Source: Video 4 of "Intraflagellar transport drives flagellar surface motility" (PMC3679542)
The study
The authors use live fluorescence imaging and optical trapping in the green alga Chlamydomonas reinhardtii to study intraflagellar transport (IFT), the movement of protein complexes called IFT trains along flagella, and ask whether it is related to gliding of cells over surfaces. From earlier work, kinesin-2 carries trains towards the flagellar tip (anterograde) and dynein-1b carries them back (retrograde).

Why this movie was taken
It is part of a drug test with ciliobrevin D, a small-molecule dynein inhibitor. Cells of the paralysed-flagella strain pf18 expressing IFT27-GFP, which marks IFT trains (shown in grey, bright on black), were immobilised on a glass coverslip with both flagella attached. The caption gives this strain; the related figure names IFT20-GFP cells. Four rows, labelled 0, 50, 100 and 150 µM from top to bottom, show the drug concentrations. TIRF imaging, recorded at 10 frames/s within 2–10 min of drug addition; 220 frames in the file. No clock or scale bar is visible.

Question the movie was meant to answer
Does ciliobrevin D change the movement or distribution of IFT trains in flagella, and does any change depend on dose and direction?

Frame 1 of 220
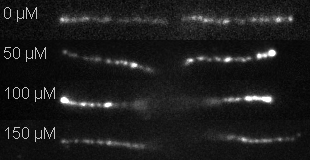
Each row shows one Chlamydomonas cell with its two flagella stuck to the glass in opposite directions. The cell body sits in the dark gap between them, mostly beyond TIRF's shallow reach, so the outer ends are the flagellar tips. The GFP-tagged IFT protein marks trains running along the axonemal microtubules just beneath the flagellar membrane. From earlier work, kinesin-2 hauls trains to the tip, bringing dynein-1b as cargo; trains are remodelled there, and dynein-1b drives them home. Pf18 flagella do not beat, but IFT still runs. Ciliobrevin D should hit the return leg, so if entry continues, trains should pile up at the tips.

Without drug, trains dot both flagella fairly evenly, with only modest tip signal, as expected when delivery and return balance. At 50 µM, one flagellum holds a large tip accumulation while its partner does not. At 100 µM, IFT protein is concentrated at or near both tips and sparse toward the base, consistent with impaired return. At 150 µM, neither tip is loaded and trains are spread along the shafts; perhaps entry or anterograde transport has also fallen, though cells vary. Brightness may be scaled differently between rows, and one frame cannot show direction or speed.

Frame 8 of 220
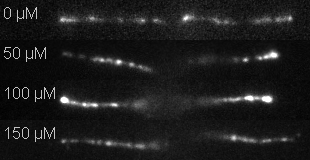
Anterograde transport is plainly still running at 50 µM. Over this 0.7 s, in the flagellum without a loaded tip, a bright IFT train starts near the base and advances steadily tipward in every frame, about a sixth of the visible flagellum. That pace is plausible for kinesin-2 and matches tipward trains in the untreated cell. There, a train also starts baseward from near one tip at about twice the tipward pace, as expected of dynein-1b; return is also the faster leg in published measurements of this strain (PMC5662288).

At 100 µM, both tip accumulations persist. Just behind one tip, a second large IFT knot stays put while the signal bridging it to the tip thins, suggesting stalled trains. In the partner flagellum, the innermost bright cluster moves toward the base at only about a third of the untreated return pace, so retrograde transport seems slowed rather than abolished. At 150 µM, one cluster moves tipward at roughly half the untreated pace while the rest shift little.

In the 50 µM flagellum with the loaded tip, the basal half suddenly fades in the last frame. This is too abrupt for transport; that part probably lifted out of the TIRF field.

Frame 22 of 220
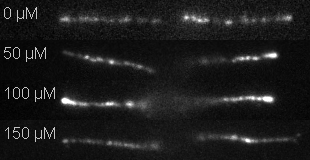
Dynein-1b is still returning IFT trains at 100 µM, but more slowly than without drug. The inner cluster runs on toward the base and reaches it within about 0.8 s, and a second cluster follows baseward, both at roughly half to two-thirds of the pace of the untreated baseward train, which nearly reaches its own base in this interval. Kinesin-2 is not equally slowed there: a train in the same 100 µM flagellum moves tipward at close to the untreated pace. Both tips stay loaded. The knot behind the other tip elongates toward the base and breaks into smaller clusters, so my "stalled trains" reading was too strong, although incoming trains may contribute to this beaded signal.

At 50 µM, in the flagellum with the loaded tip, a train behind the accumulation moves steadily outward and merges with it within about 1.2 s, while others follow. In its partner, the bright train continues tipward, covering roughly a third of the visible flagellum. The loaded tip does not grow, so some material may be leaving.

At 150 µM, one cluster moves tipward at a little over half the 50 µM pace and the opposite flagellum barely changes, hinting that anterograde transport is also slowed.

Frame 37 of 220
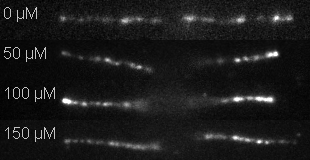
Dynein-1b gives the untreated cell its clearest return run here. In one flagellum a bright, elongated IFT cluster travels baseward from the outer shaft past mid-shaft at about twice the pace of tipward trains, crossing them as it goes.

Kinesin-2 is moving trains at 50 µM about as fast as without drug. In the 50 µM flagellum with the loaded tip, spaced IFT trains advance toward the tip in procession, with new ones appearing behind them, at nearly the pace of two bright untreated trains. The leading cluster reaches the tip, whose signal dims midway and then recovers. This reservoir may be turning over, although a brief lift from the TIRF field could also dim it.

At 100 µM, both tips remain loaded, but one accumulation broadens toward the base late on. Slow departures or arriving trains queuing behind it could both explain this.

At 150 µM, the same cluster slows to about a third of the 50 µM pace. IFT protein also brightens near that flagellum's base, so entry may be continuing, unless this part has merely settled closer to the glass.

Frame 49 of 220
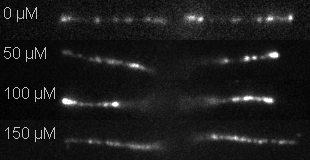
Dynein-1b completes the return in the untreated cell: the bright baseward cluster reaches the flagellar base within about 0.6 s, still at roughly twice the tipward pace.

Kinesin-2 matches its drug-free pace at 50 µM. In the flagellum with the loaded tip, one train runs steadily from mid-shaft into the tip over this 1.2 s, with another following, and trains in the untreated flagella cover almost the same distance. The 50 µM tip pool ends slightly larger, so over this stretch delivery probably matches or outpaces departure.

At 100 µM, a gap opens between one tip pool and the knot behind it, as material separates and drifts baseward at only about a quarter of the untreated return pace. This favours slow departure over simple queuing, and weakened dynein-1b could explain it. In the partner flagellum, a cluster creeps tipward at about two-fifths of the untreated pace and the basal part empties behind it, through reduced entry or lifting out of the TIRF field.

At 150 µM, the formerly creeping cluster stays nearly in place, but a fainter train has emerged ahead of it and advances tipward at about half the untreated pace. Trains in one flagellum are therefore not all stalled.

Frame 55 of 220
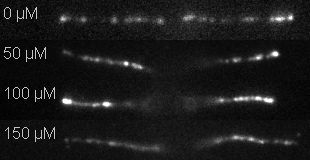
Dynein-1b can be seen working at 50 µM. In the flagellum without a loaded tip, a faint IFT cluster leaves the tip and runs baseward about a quarter of the visible flagellum in under a second, at roughly two-thirds of the untreated return pace, crossing a bright incoming train.

Kinesin-2 still carries trains tipward at up to 100 µM. In the 50 µM flagellum with the loaded tip, a bright train advances steadily, nearly matching a train in the untreated cell. The tip pool ends smaller and more compact, so its earlier growth was temporary; a faint cluster just behind the tip may be material leaving, but it is too small to be sure.

At 100 µM, the bright cluster in the flagellum with the emptied base now runs tipward at roughly two-thirds of the untreated pace, up from two-fifths, with a smaller one ahead. In the partner, a faint basal cluster also moves tipward while the gap behind the tip pool partly refills; both tips stay loaded.

At 150 µM, the bright clusters barely move, but the faint train ahead keeps its half-pace advance along the outer shaft. One flagellum's basal half shifts sideways and dims, so its brightness change may reflect altered contact with the glass.

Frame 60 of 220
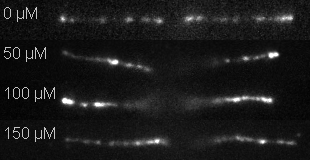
At 50 µM, kinesin-2 still moves IFT trains at about the untreated pace. In the flagellum with the loaded tip, a train just behind the tip closes in and joins the pool, leaving it elongated, so delivery continues. The bright train in its partner covers about as much ground tipward as two trains in one untreated flagellum. The faint baseward run in that partner appears to continue past mid-shaft at close to the untreated return pace, so dynein-1b there is only modestly affected.

At 100 µM, the bright cluster keeps moving tipward at roughly three-quarters of the untreated pace and trails a tail of signal. The smaller cluster ahead advances, then halts short of the tip pool over the last 0.2 s. This pause may reflect queuing behind unreturned material, or opposing motors on the same train. In the other flagellum, the material that left the tip pool drifts slowly on toward the knot.

At 150 µM, most clusters brighten almost in place, but the faint outer train closes on one tip at about half the untreated pace, so transport is slowed and patchy rather than stopped. One flagellum's basal half swings back and brightens, probably by renewed contact with the glass, so my earlier inference of continuing entry from basal brightening was weak.

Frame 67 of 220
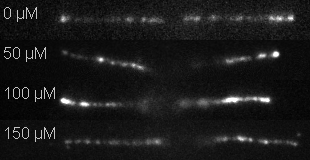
Kinesin-2 is now hauling IFT trains tipward at 100 µM at close to the 50 µM pace. The bright 100 µM cluster covers nearly as much of its flagellum in this 0.7 s as two trains do at 50 µM. The smaller cluster ahead resumes moving and appears to join the tip pool, so its earlier halt was brief, and the two-thirds to three-quarters pace I estimated need not mean weakened anterograde motors.

At 50 µM, the recently delivered train merges into the loaded tip, which rounds into one compact spot while the next train closes in steadily.

In the other 100 µM flagellum, the mid-shaft knot broadens a little toward the base over the first 0.3 s, then largely stops while staying bright. Weak dynein-1b movement or incoming trains joining its rear could explain this.

At 150 µM, clusters shift only slightly tipward, so transport remains almost stalled, with no pile-up at either tip.

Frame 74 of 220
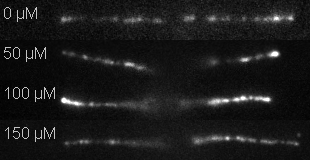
At 100 µM, opposing IFT traffic meets in the flagellum with the mid-shaft knot. A diffuse cluster near its base, driven by kinesin-2, advances at close to the untreated tipward pace and sharpens, probably as it enters a part held closer to the glass. Meanwhile a strand extends baseward from the knot at roughly half the untreated return pace and runs into it, while the leading part of the knot shifts tipward. The knot therefore seems to be a place where slowly departing material and arriving trains overlap, and weakened dynein-1b would lengthen that overlap. In the partner flagellum, the bright cluster closes on the tip pool, leaving one elongated accumulation.

At 50 µM, trains in both flagella match the untreated pace, and the train behind the loaded tip merges with it.

At 150 µM, one mid-shaft cluster moves tipward at about half the 50 µM pace while its neighbours creep or stay put. One basal half brightens as the other fades, which fits the cell rocking on its flagella better than altered IFT entry.

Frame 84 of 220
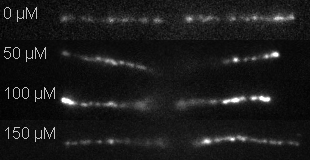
Dynein-1b pulls material away from a loaded tip at 100 µM, slowly. In the flagellum whose bright cluster had just joined the tip pool, a compact cluster separates from the pool's rear and moves baseward at about a third of the untreated return pace.

In the partner, kinesin-2 carries the large mid-shaft knot tipward instead of leaving it parked. Its front clusters run into the tip pool while the rear group follows as a beaded procession, with a gap opening between them and both tips still loaded. The rear group covers only a little over half the distance travelled in this 1.0 s by the next train at 50 µM. This fits trains that had bunched and are now released.

At 50 µM, the leading train reaches the loaded tip and the next advances steadily behind it, sharpening as it enters the part held closer to the glass.

At 150 µM, a basal cluster in one flagellum brightens and moves tipward at roughly half the 50 µM pace, while clusters in the opposite flagellum barely shift. Some anterograde transport and probably entry persist, although this flagellum also bends slightly.

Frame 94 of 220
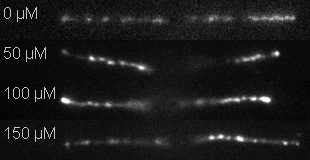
Kinesin-2 unpacks the bunched IFT material at 100 µM into a line of separate trains. The leading part of the former knot runs tipward at roughly three-quarters of the 50 µM pace while the rear part lags at a little over half, so the knot stretches into beads. Trains released one after another, or slowed by neighbours on the same microtubules, could explain this. Ahead of them, a cluster merges into the tip pool, which stays large, and near the base a faint cluster advances tipward, probably newly entered material. In the partner flagellum, the cluster that left the tip keeps moving baseward at only about a quarter of the untreated return pace while a train passes it heading tipward, so dynein-1b is working but weakly.

At 50 µM, a train joins the loaded tip, briefly elongating it, yet the pool ends smaller and compact. Material may be leaving in trains too faint to follow. A bright new train emerges near the partner's base.

At 150 µM, a mid-shaft cluster moves tipward at a little under half the 50 µM pace and more basal clusters at about two-thirds, supporting slowed rather than arrested anterograde transport there.

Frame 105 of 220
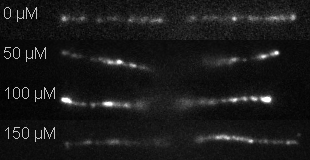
Kinesin-2 carries trains tipward normally at 50 µM, but they now run into material that does not move with them. In the flagellum without a loaded tip, the bright new train covers about a quarter of the visible shaft in 1.1 s, as far as a train in the untreated cell. A mid-shaft cluster ahead nearly holds its place, so the gap between them closes.

At 100 µM, in the flagellum with the slow baseward cluster, a train coming the other way halts mid-shaft about where the two meet. Incoming clusters then arrive at the untreated pace and merge with it, forming a bright knot. Bunching therefore seems to start where arriving trains meet stalled or returning ones, though simple overlap of opposite traffic would look alike. In the partner, the newly entered train stops about a third of the way along and stays put for the last half second. Tethering to the glass through the flagellar membrane is one possible cause. Both tips stay loaded.

At 150 µM, one cluster moves tipward at about half the untreated pace, while beads behind it blur into a streak. Clusters in the opposite flagellum barely move, so slowing remains uneven.

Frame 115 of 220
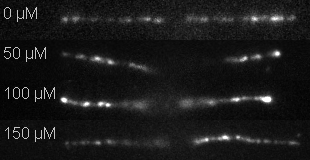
Kinesin-2-driven trains at 50 µM are not blocked by the slow IFT material in their path. In the flagellum without a loaded tip, the bright train overlaps the nearly stationary cluster within 0.3 s and keeps going without slowing, much like a train in the untreated cell. The cluster is no longer distinct afterwards, so it may have been swept along or simply passed. Ahead, IFT material peels off that flagellum's tip and heads baseward at about half the untreated return pace, so dynein-1b is active but apparently slowed.

At 100 µM, the new mid-shaft knot breaks up into separate beads, which run tipward at about the 50 µM pace, so this bunching was brief. That flagellum's tip pool ends smaller, with no traceable baseward train; departure or a slight lift could explain it. The partner's tip stays heavily loaded, and its halted train remains parked nearer the base throughout.

At 150 µM, one flagellum's main cluster barely moves. In the other, the leading bead of the streak still moves tipward at about half the untreated pace for most of the interval.

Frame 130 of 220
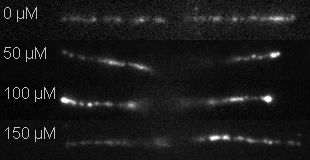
At 50 µM, dynein-1b returns material through one flagellum while trains bunch in the other. In the flagellum without a loaded tip, the departing material continues past mid-shaft toward the base at about half the pace of a faint baseward train now crossing an untreated flagellum. In the flagellum with the loaded tip, a bright train first matches an untreated one, then halts about a quarter of the flagellum short of the tip for roughly half a second and spreads out. Its front goes on to the tip pool while beads remain behind, the rearmost perhaps slipping baseward. Overlap with a departing train could explain this, as could a pause.

At 100 µM, the rear of two trains pauses for about half a second; both then advance at roughly four-fifths of the untreated pace, and the tip ahead regains material, so its earlier shrinkage was temporary. In the partner, the parked train stays in place, smearing and sharpening again.

At 150 µM, basal material moves tipward at about half the untreated pace and gathers behind a nearly stationary cluster, suggesting local crowding; the opposite flagellum changes little.

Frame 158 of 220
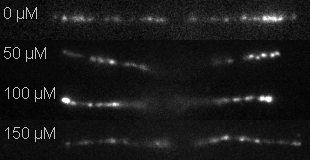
Dynein-1b carries IFT material back in both 50 µM flagella. In the one with the loaded tip, a train leaves the pool midway and runs baseward about a quarter of the flagellum in 0.8 s, at roughly three-quarters of the untreated return pace. Successive trains still arrive, yet the pool shrinks until it is about as bright as the beads queued behind it. In the partner, the returning cluster decelerates near the base and stops there.

At 100 µM both tips stay loaded. The train parked in one flagellum starts again and runs to the tip pool at close to the 50 µM pace, closing up with others behind it. In the other, a new train moves tipward and then halts less than halfway along for the rest of the interval. Parking and restarting suggest a reversible hold, such as tethering to the membrane or opposing motors, rather than a dead kinesin-2.

At 150 µM, the basal cluster keeps moving tipward at about half pace, past one that stays parked, with no large tip pool.

One untreated flagellum also gathers a bright cluster short of its tip, so transient bunching alone does not show dynein inhibition.

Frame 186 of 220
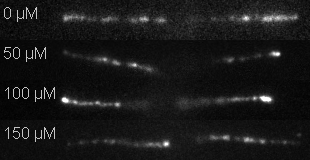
A single arriving train rebuilds the depleted 50 µM tip pool, so the emptying I described was temporary. The pool first gathers the queued IFT material, then elongates and dims. A bright train next runs steadily from mid-shaft over about 40% of the visible flagellum in 1.4 s, leaving the tip bright again. An untreated train keeps almost the same pace, so kinesin-2 seems unimpaired. In the partner flagellum, two clusters run baseward at roughly half to three-quarters of the untreated return pace, so dynein-1b return survives at this dose.

At 100 µM, both tips stay loaded throughout. In one flagellum the halted train restarts tipward after about two seconds at rest, while fainter material behind it moves baseward at about two-fifths of the untreated return pace. In the other, a bead just behind the tip pool hardly moves for most of the interval. The untreated cluster short of its tip instead splits and spreads tipward.

At 150 µM, one mid-shaft cluster now creeps at roughly a tenth of the 50 µM pace, and neither tip accumulates material. One flagellum brightens abruptly near its base, probably by rocking toward the glass; within the part now lit, the front of the material edges tipward at about half pace.

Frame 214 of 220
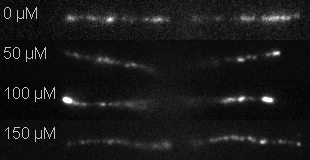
Kinesin-2 delivers trains in series at 50 µM without the tip pool growing. In the flagellum with the loaded tip, a bright train runs from mid-shaft to the tip in about 1.9 s, matching an untreated train over its first 0.9 s, and another emerges behind it. The pool ends no larger, so material is probably leaving. In the partner, a cluster returns from mid-shaft almost to the base at close to the untreated return pace.

At 100 µM, both tips remain strongly loaded. One grows brighter as its shaft thins, yet faint clusters in that flagellum move baseward at about two-fifths to half of the untreated return pace. In the other, a bright cluster advances tipward at roughly three-quarters of the 50 µM pace. Continued delivery with slowed return fits this best.

At 150 µM, material near one base spreads tipward briefly, then fades almost in place, probably by lifting from the glass. In the opposite flagellum, a train runs from near the base to mid-shaft at a little over half the 50 µM pace, and a cluster ahead moves at about a quarter. Anterograde motion is thus slowed but not stopped. An untreated bright cluster again lingers short of its tip, then spreads. With one cell per dose, the trend remains tentative.

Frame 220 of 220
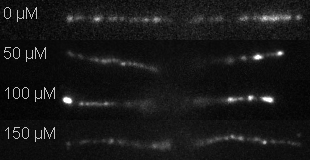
Kinesin-2 keeps supplying the tip at 50 µM to the end of the movie. In the flagellum with the loaded tip, a bright IFT train advances steadily in every frame, about as fast as an untreated train that runs into the cluster behind its tip. The 50 µM tip pool meanwhile shrinks and stays compact, so material is probably leaving, though no baseward train stands out in this short stretch.

At 100 µM, both tip pools persist. The leading cluster behind one tip moves outward at about three-quarters of the 50 µM pace while the cluster behind it barely advances, so the group spreads into beads. Anterograde slowing here is variable, as trains elsewhere in this cell ran nearly normally.

At 150 µM, the main cluster edges tipward at about a quarter of the 50 µM pace and the faint tip spot fades, so it was not the start of accumulation. Together, these cells suggest slowed dynein-1b return with tip retention at 100 µM, and slowed tipward traffic with no convincing baseward runs at 150 µM.

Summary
IFT in these nearly stationary pf18 flagella is a two-way shuttle: from earlier work, kinesin-2 carries trains to the tip and dynein-1b returns them. Over 22 s without drug, trains ran tipward at a steady pace, crossing a visible flagellum in about 5 s, and fewer, mostly fainter trains ran baseward about twice as fast; one bright return crossed a whole flagellum at about 2–4 s. Neither tip held a lasting large pool, though one flagellum gathered clusters short of its tip.

At 50 µM, trains ran tipward at the untreated pace. Baseward clusters were still visible, at about half to nearly full untreated return pace. One tip was loaded from the start, but its pool turned over: it was lowest near 17.7 s and was rebuilt by an arriving train by 18.5 s.

At 100 µM, both tips stayed loaded while trains arrived at roughly half to full pace. Material left the tips or moved down the shafts at about a sixth to two-thirds of the untreated return pace. Some trains parked mid-flagellum for 2–3 s and then restarted.

At 150 µM, one flagellum's best trains moved tipward at about half pace; other clusters crept or stood still. No baseward run was convincing, and neither tip accumulated material lastingly. Some basal brightness changes probably came from flagella rocking against the glass.

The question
Largely yes, for these four cells. Return slows with dose: about twice the tipward pace without drug (frames 4–43, 122–138), half to full at 50 µM (47–63, 108–138, 142–150, 168–206), mostly a quarter to two-thirds at 100 µM (8–18, 33–46, 77–95, 164–174, 186–215), and unresolved at 150 µM. Tipward pace is normal at 50 µM, typically 60–70% at 100 µM with some trains at full pace, and half or less at 150 µM. The drug therefore acts first and more strongly on the retrograde leg, but is not purely retrograde. Two persistent pools at 100 µM fit slowed return; other work reports that 0.1 mM ciliobrevin D lowers retrograde velocity more than anterograde, halves train frequency in both directions and more than doubles tip resting time (PMC5662288). Distribution is weaker evidence. An untreated cell of this strain in the study's bead movie also has one loaded tip, and the 100 µM tips are too bright for the display to show growth. Total signal also falls by about half at 100 µM and by over a third at 50 µM, through bleaching or lifting, so falling pools need not mean departure. One cell per dose and no pre-drug frames limit the conclusion; many kymographs are needed.

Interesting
1. At 50 µM, only one flagellum of the cell has a loaded tip. Its dynein-1b supply or tip turnover could differ from its partner's, or its tip may sit closer to the glass; since an untreated cell shows the same asymmetry, the drug need not be the cause. Low confidence in any mechanism. Compare mother and daughter flagella in many cells, using a membrane marker to control for contact.

2. At 100 µM, trains park or knot mid-flagellum and later restart, sometimes where opposite traffic meets. Opposing motors on one train, slow returning material in the way, or tethering to the glass could hold them. The parking is clear, its cause is not, and an untreated cluster also sat still for about 2.5 s. Photobleach part of a flagellum to isolate single trains, or tag IFT and dynein-1b in two colours.

3. At 150 µM, tipward trains slow and tips stay unloaded. Reduced delivery could prevent pile-up; inhibited dynein riding as cargo might drag on trains, return could fail to recycle IFT proteins to the base, or the drug might affect kinesin-2 or ATP supply. The slowing is fairly secure in this cell, the mechanism speculative. Test purified kinesin-2 with the drug, measure ATP, try washout, and compare a temperature-sensitive dynein-1b mutant.

